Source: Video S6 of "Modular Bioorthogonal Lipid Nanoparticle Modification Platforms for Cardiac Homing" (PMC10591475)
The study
The authors coat preformed lipid nanoparticles (LNPs) with a two-part membrane-binding protein, then test the particles on C2C12 mouse myoblasts and in living zebrafish larvae. One part is a surfactant-conjugated supercharged GFP membrane anchor fused to SpyCatcher; the other is mCherry-SpyTag fused to CshA, a fibronectin-binding bacterial protein. SpyCatcher and SpyTag couple covalently.

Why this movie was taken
It is one of three views (heart, dorsal aorta, caudal vein plexus) of 2-day-old larvae given the complete coated particles ("1:2-LNPs"). About 2 nL (roughly 3 × 10^6 particles) was injected into the duct of Cuvier. This view is the dorsal aorta, an artery, by live confocal microscopy. Green is GFP (anchor part), red is mCherry (CshA part). Single panel; printed clock 0 to 30.30 s; scale bar 10 µm.

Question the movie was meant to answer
What green and red signal is seen in the dorsal aorta after injection, is it diffuse or particulate, and does it move or stay in place?

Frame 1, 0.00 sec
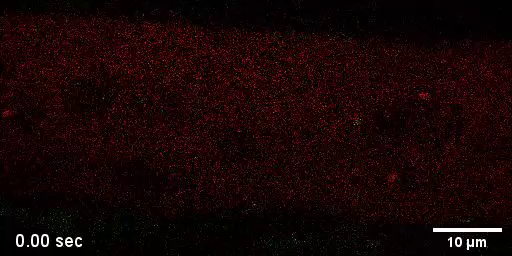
The dorsal aorta carries blood from the heart toward the tail through a tube of thin endothelium. In other work, fibronectin lies mostly in the matrix around such vessels, so blood-borne CshA would reach it only where it is exposed or accessible through the wall. Each LNP should carry the GFP anchor covalently joined to mCherry-CshA. The movie tests whether the two parts stay together in flowing arterial blood, and whether particles circulate or are held at the wall.

At this moment the plasma is loaded with mCherry: a weak, grainy signal fills a lumen about 25 µm wide and drops off sharply at both margins, so most of the label is still inside the vessel. Vague darker patches within it are probably blood cells excluding the labelled plasma. Three small mCherry-rich spots stand out inside the lumen, perhaps particle clusters or label on cells. The diffuse pool could be uncoupled mCherry-CshA, or single LNPs too small and fast to resolve. GFP is sparse in the lumen, with one faint speck, and the weak GFP-channel speckle in tissue beside the vessel may be autofluorescence. Neither wall shows a continuous mCherry lining. One frame cannot show whether the spots are moving.

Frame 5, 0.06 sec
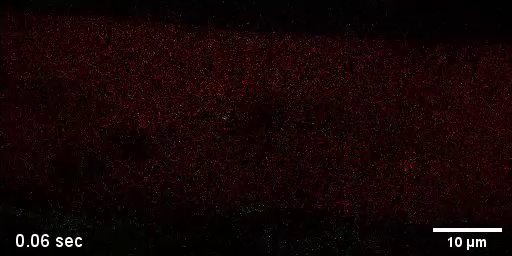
Blood flow is replacing the contents of the aorta within 0.06 s. None of the three mCherry-rich spots remains in its earlier position, so they were probably carried in the stream rather than held at the wall, although some may have left the focal plane. The dark patches have shifted together by roughly 16 µm along the vessel, about 270 µm/s, as expected if they are passing blood cells. In other zebrafish of this age, aortic blood averages about 390 µm/s (PMC9598615). The vessel margins and the speckled tissue outside stay put, which argues against movement of the larva itself.

The faint GFP-bearing speck seen in mid-lumen at 0 s has a likely counterpart about 18 µm along in the same direction, so it was probably carried with the blood. A faint mCherry spot now lies near one of the earlier sites, but at this flow speed it is a new arrival. Its weak GFP is too close to the noise to show coupling of the two coat parts. The diffuse mCherry pool persists, slightly dimmer, and a drop in one frame does not show clearance. Neither wall has gained a lining.

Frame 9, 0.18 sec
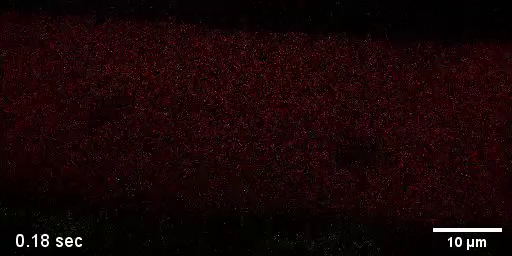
The aorta keeps flushing labelled material through, and nothing yet stays behind. The faint mCherry spot seen at 0.06 s is gone, and around 0.12 s two mCherry-rich spots, about 1 to 3 µm long, crossed the half of the lumen farther from the sharper-edged wall, then vanished by 0.18 s. Each visit lasted about one exposure, which fits clusters carried by fast arterial flow, although passing out of focus would look the same. One of them lay beside a dark patch, so it may have been label riding on a blood cell rather than a free particle cluster. A different dark patch, about 6 µm across, now sits in that same half of the lumen, near the size expected for a passing blood cell.

The diffuse mCherry rose by nearly a fifth from 0.06 to 0.18 s, so the dimming noted earlier was not clearance. A swing this quick may follow the pulse, but one rise cannot show that. No distinct GFP spot is visible in the lumen now, leaving coupling of the two parts untested, and the wall remains unlined.

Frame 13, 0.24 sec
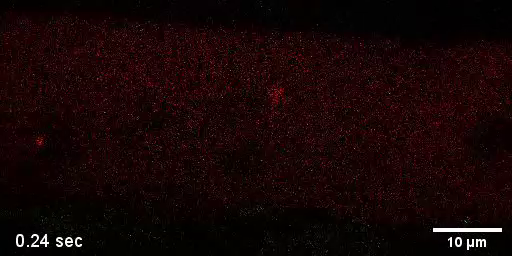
The aorta brings two more mCherry-rich bodies into view, both well inside the lumen and absent at 0.18 s, so the stream still supplies particulate label on top of the diffuse plasma pool. One is a ragged patch about 2 µm across near mid-vessel and the other a compact spot near 1 µm. Both look much larger than a single LNP (typically around 100 nm), although blur enlarges small objects, so they are more likely clusters or label on cells.

The compact spot sits at the edge of a dark patch that is probably a blood cell. This is the second such pairing, which modestly favours label carried on cells, though chance overlap is possible. The dark patch seen at 0.18 s has gone and others have appeared, consistent with continuing flow.

Neither spot shows clear GFP. The anchor may be below detection, its emission may be partly lost by energy transfer to mCherry, or these may be mCherry-CshA aggregates without anchor. The wall still holds no visible label.

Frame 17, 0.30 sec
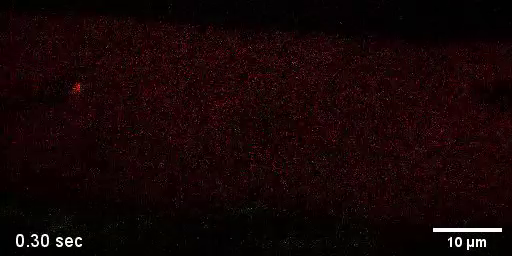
The aorta has exchanged its contents again, and still nothing visible has stuck. Both mCherry-rich bodies from 0.24 s are gone from their places, and a single compact one, a little under 2 µm long, now lies about 10 µm from the nearer wall. The ragged mid-vessel patch probably became this spot by travelling about 29 µm along the axis, at roughly 480 µm/s, because the pattern of dark, cell-like patches shifted by the same distance in the same direction. Its changed shape and the gap between frames still allow a new arrival.

The spot borders a dark patch, the third such pairing, which adds a little support for label riding on blood cells. If the match is right, body and blood move at the same speed, as they would whether the label is on cells or free in plasma.

Diffuse mCherry is falling after its high point at 0.18 s. A rise and fall over about 0.3 s is close to one heartbeat at this age, so the pulse is a likelier cause than random flicker. The spot shows no clear GFP, so coupling remains untested, and neither wall has gained a lining.

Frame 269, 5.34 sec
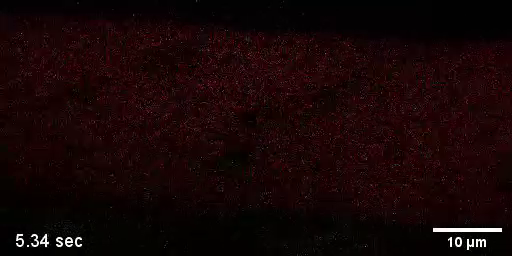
The aorta is still carrying mCherry in the plasma after about 5 s and roughly 18 heartbeats. The diffuse signal rises and falls regularly about every 0.29 s, near 3.5 beats per second, by close to a fifth from peak to trough. This is probably the pulse, perhaps because it distends the vessel, shifts it through the focal plane or changes the mix of plasma and cells. Averaged over beats the pool is nearly steady, with no sign of rapid clearance.

The stream also keeps delivering discrete mCherry-rich bodies. Several crossed different parts of the lumen between 5.04 and 5.28 s, including an elongated one about 4 µm long near one wall, perhaps an aggregate or a cluster smeared by flow during scanning. All are absent at 5.34 s, so none of them was held in view.

A second kind of body has appeared: compact spots that are stronger in GFP than in mCherry crossed the lumen at 0.66, 1.98 and 4.86 s, each for one exposure. These could be anchor that has lost, or never joined, its CshA partner, or autofluorescent material. The wall remains unlined, so these seconds give no evidence of CshA-mediated capture here.

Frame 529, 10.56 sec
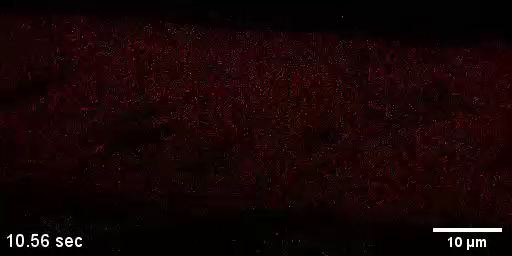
The aorta is still circulating labelled plasma 10 s into the movie, and a body has now been seen moving slowly along its wall. From 10.08 to 10.20 s a GFP-rich spot, about 1.5 µm across and within about 1.5 µm of the nearer wall, advanced roughly 4.5 to 5 µm per frame, about 80 µm/s, the same way as the blood. Blood cells in the main stream move several times faster even at the slow end of the beat. Slow plasma beside the wall could account for this pace without any binding, although weak rolling contact would look similar. It was gone by 10.26 s, so it was not held.

Other GFP-rich spots crossed in one exposure each, among them those at 7.32, 8.10, 9.78 and 10.32 s, with much less mCherry than GFP. They differ from the mCherry-rich bodies, such as the one about 2 µm long beside a dark patch at 10.50 s that had left its site by 10.56 s. Part of the GFP-anchor signal and most of the mCherry-CshA signal therefore seem to travel on different bodies. A faint mCherry spot now lies near one end of an elongated dark patch about 10 µm long, probably a blood cell seen edge-on or smeared by flow. Diffuse mCherry keeps its beat-by-beat swing with no noticeable clearance.

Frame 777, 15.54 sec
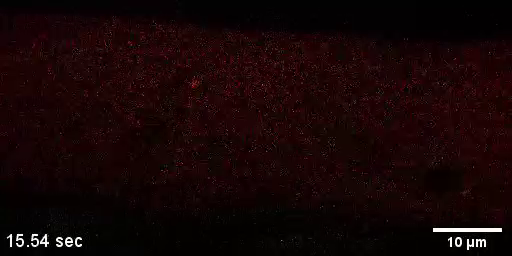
The aorta is still a conduit rather than a capture site halfway through the movie. Over about 54 heartbeats labelled blood has probably passed this stretch repeatedly, yet neither wall holds a lasting spot or lining. Sparse single LNPs on the endothelium could still fall below detection in so dim a signal. Diffuse mCherry fills the lumen with its regular swing, so the plasma pool persists.

The stream carries clusters of varied size, brightness and composition. A body about 2 µm inside the nearer wall at 14.34 s was about equally strong in GFP and mCherry, the clearest sign so far that some carry both coat parts, without proving they are coupled. One of the brightest, about 3 µm long and near mid-vessel at 15.24 s, was gone by 15.30 s. It had no more GFP relative to mCherry than the surrounding plasma signal does, so it adds no evidence of anchor. Another, beside a dark patch at 15.42 s, had left by 15.48 s.

Now a small spot about 8 µm from the nearer wall touches no clear dark patch, while a probable blood cell, about 6 µm long, passes near the opposite wall with only a faint speck at its edge. Attachment to cells therefore remains unresolved.

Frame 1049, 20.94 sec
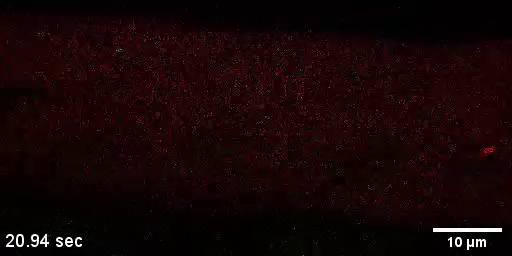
The aorta is still circulating labelled plasma at about 21 s, after roughly 72 heartbeats, and its particulate load arrives unevenly. At 20.76 s almost no discrete bodies were in view, yet at 20.88 s about five mCherry-rich ones, some 1 to 3 µm long, lay scattered across the lumen. By 20.94 s their sites had emptied, and a single body about 2 µm long lies well inside the far wall. The plasma signal was near the low point of its swing at 20.88 s, so a brighter view does not explain the extra bodies, although that frame is sharper than its neighbours and shows faint ones better. Sparse bodies arriving at random would give much of this unevenness.

The brightest mid-vessel body at 20.88 s bordered a dark patch, probably a blood cell, while others touched none, so carriage on cells remains unresolved. GFP-rich bodies crossed at 16.56 and 20.10 s. A GFP-leaning speck now sits about 4 µm inside the nearer wall with little mCherry, well above the noise, and is possibly anchor without visible CshA partner. Neither wall has gained label, so visible capture is still absent.

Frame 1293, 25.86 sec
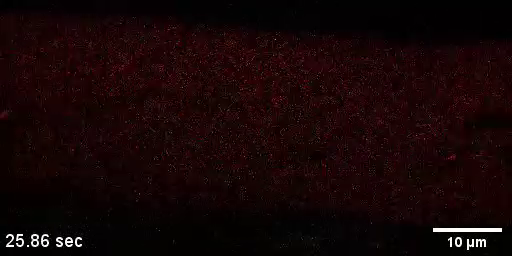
The aorta is still circulating labelled plasma at about 26 s, and its walls remain unlabelled, but the last 5 s brought the brightest GFP-rich bodies of the movie so far. The strongest, about 3 µm long and 10 µm inside the nearer wall, crossed at 21.84 s with much less mCherry than GFP and was gone by 21.90 s. Others passed at 22.08, 23.28, 23.82 and 24.72 s. At 23.28 s one shared the lumen with separate, bright mCherry-rich bodies. Because both kinds appear in one exposure under the same settings, uneven detection alone cannot explain the difference. Incomplete coupling or separation of the coat parts would fit, as would aggregates of either protein, or autofluorescent material among the GFP-rich ones.

Neither the mCherry-rich body nor the GFP-leaning speck from 20.94 s was retained. The roughly 1 µm mCherry spot now in the far half of the lumen lies near the former body's site, but that region emptied in between, so it is a new arrival. A compact cluster passed about 6 µm inside the nearer wall at 25.50 s without being held, whereas almost none were visible at 25.74 s. The diffuse mCherry pool is very slightly lower than 5 s ago, beneath its beat-by-beat swing.

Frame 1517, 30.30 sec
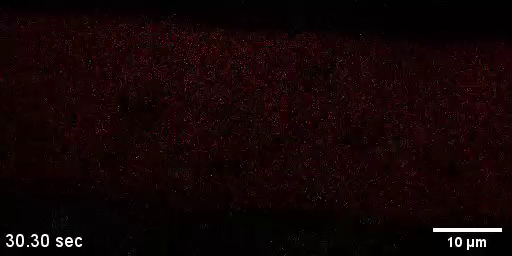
The aorta ends the movie as it began, as a conduit: after about 30 s and roughly 105 heartbeats it still holds an mCherry-labelled plasma pool, with no visible label retained at either wall. The pool is some 8% below its level in the first seconds, from slow clearance or bleaching. A mid-vessel cluster bordered a probable blood cell at 30.00 s. At 30.18 s about five bodies crossed together, including a bright one about 3 µm long and 7 to 8 µm inside the nearer wall, whose oblique shape may be motion skew during scanning. All had left those sites by 30.24 s, and now only dark, cell-like gaps stand out.

That bright body's GFP was only slightly higher, relative to mCherry, than in other mCherry-rich bodies, so it is weak evidence for both coat parts. A spot at 29.22 s with equal GFP and mCherry is better support, while one at 28.20 s was GFP-rich. Covalent coupling remains unproven. The diffuse pool lacks matching GFP, so it may include free mCherry-CshA, or GFP may be under-detected. Fast arterial shear and little accessible fibronectin could both limit capture here, but sparse single LNPs on endothelium would escape detection.

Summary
The dorsal aorta carried coated-LNP label as a dilute mCherry pool in the plasma plus occasional larger bodies, and visibly retained neither. mCherry filled the lumen and fell off at both margins. Dark patches, probably blood cells, moved steadily one way along the vessel, presumably tailward, at about 285 µm/s at the slow point of each beat and above 600 µm/s soon after the plasma signal peaked; other work gives a mean near 390 µm/s at this age (PMC9598615). The plasma signal itself rose and fell about 3.5 times per second, roughly 105 cycles in all, probably with the heartbeat. Bodies came and went within about one exposure. Most were mCherry-rich. About thirty were instead GFP-rich, the brightest at 21.84 s. A few, as at 14.34 and 29.22 s, were about equal in both. One GFP-rich body moved along the nearer wall from 10.08 to 10.20 s at about 80 µm/s and then left. The plasma pool persisted to 30.30 s, declining by about 8%, from slow clearance or bleaching. Capture may have been limited by shear or by poor access to fibronectin, which endothelial cells in other work deposit mainly on their outer, basolateral side (PMC5122980).

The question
The movie answers partly. The signal is mainly diffuse mCherry confined to the lumen, with sparse mCherry-rich bodies about 1 to 4 µm long and rarer GFP-rich ones about 1 to 3 µm long. The bodies move: at 0.24 to 0.30 s one probably travelled 29 µm, the same distance as the blood pattern, and those at 20.88 and 30.18 s were gone from their sites one frame later. No GFP spot or lining persisted at either wall over the movie, and mCherry formed no peak at the margins. In the paper's next movie in file order, probably the caudal vein view, several GFP patches do persist at the vessel wall, so retention of that strength would have been seen here. Single LNPs would be unresolved, so sparse wall binding, coat coupling and the identity of the diffuse pool stay open, as does comparison with uncoated particles.

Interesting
First, the two coat colours are often on different bodies. mCherry-rich bodies have about the same low GFP share as the plasma, while GFP-rich ones have far more, sometimes in the same exposure, so uneven detection alone cannot explain it. Incomplete coupling, separated coat parts, protein aggregates, energy transfer within the mCherry-rich bodies, or autofluorescence of the GFP-rich ones could. I am confident of the two kinds, not of the cause. Single-colour controls, uninjected larvae, acceptor bleaching and gels of recovered plasma would separate these.

Second, mCherry-rich bodies lie beside dark, cell-like patches about twice as often as expected by chance (71% against 36%), whereas GFP-rich ones do not (27% against 32%). This suggests that many mCherry-rich bodies ride on or in blood cells, with moderate confidence because the video is noisy and compressed. Faster imaging with labelled blood cells, testing for co-movement, would check it.

Third, the circulating bodies look far larger than single LNPs, so they may be particle aggregates, perhaps bridged by plasma proteins, or label on cells. Blur and motion smear inflate size. Sizing particles in larval or fish plasma, and adding a lipid dye, would test this.

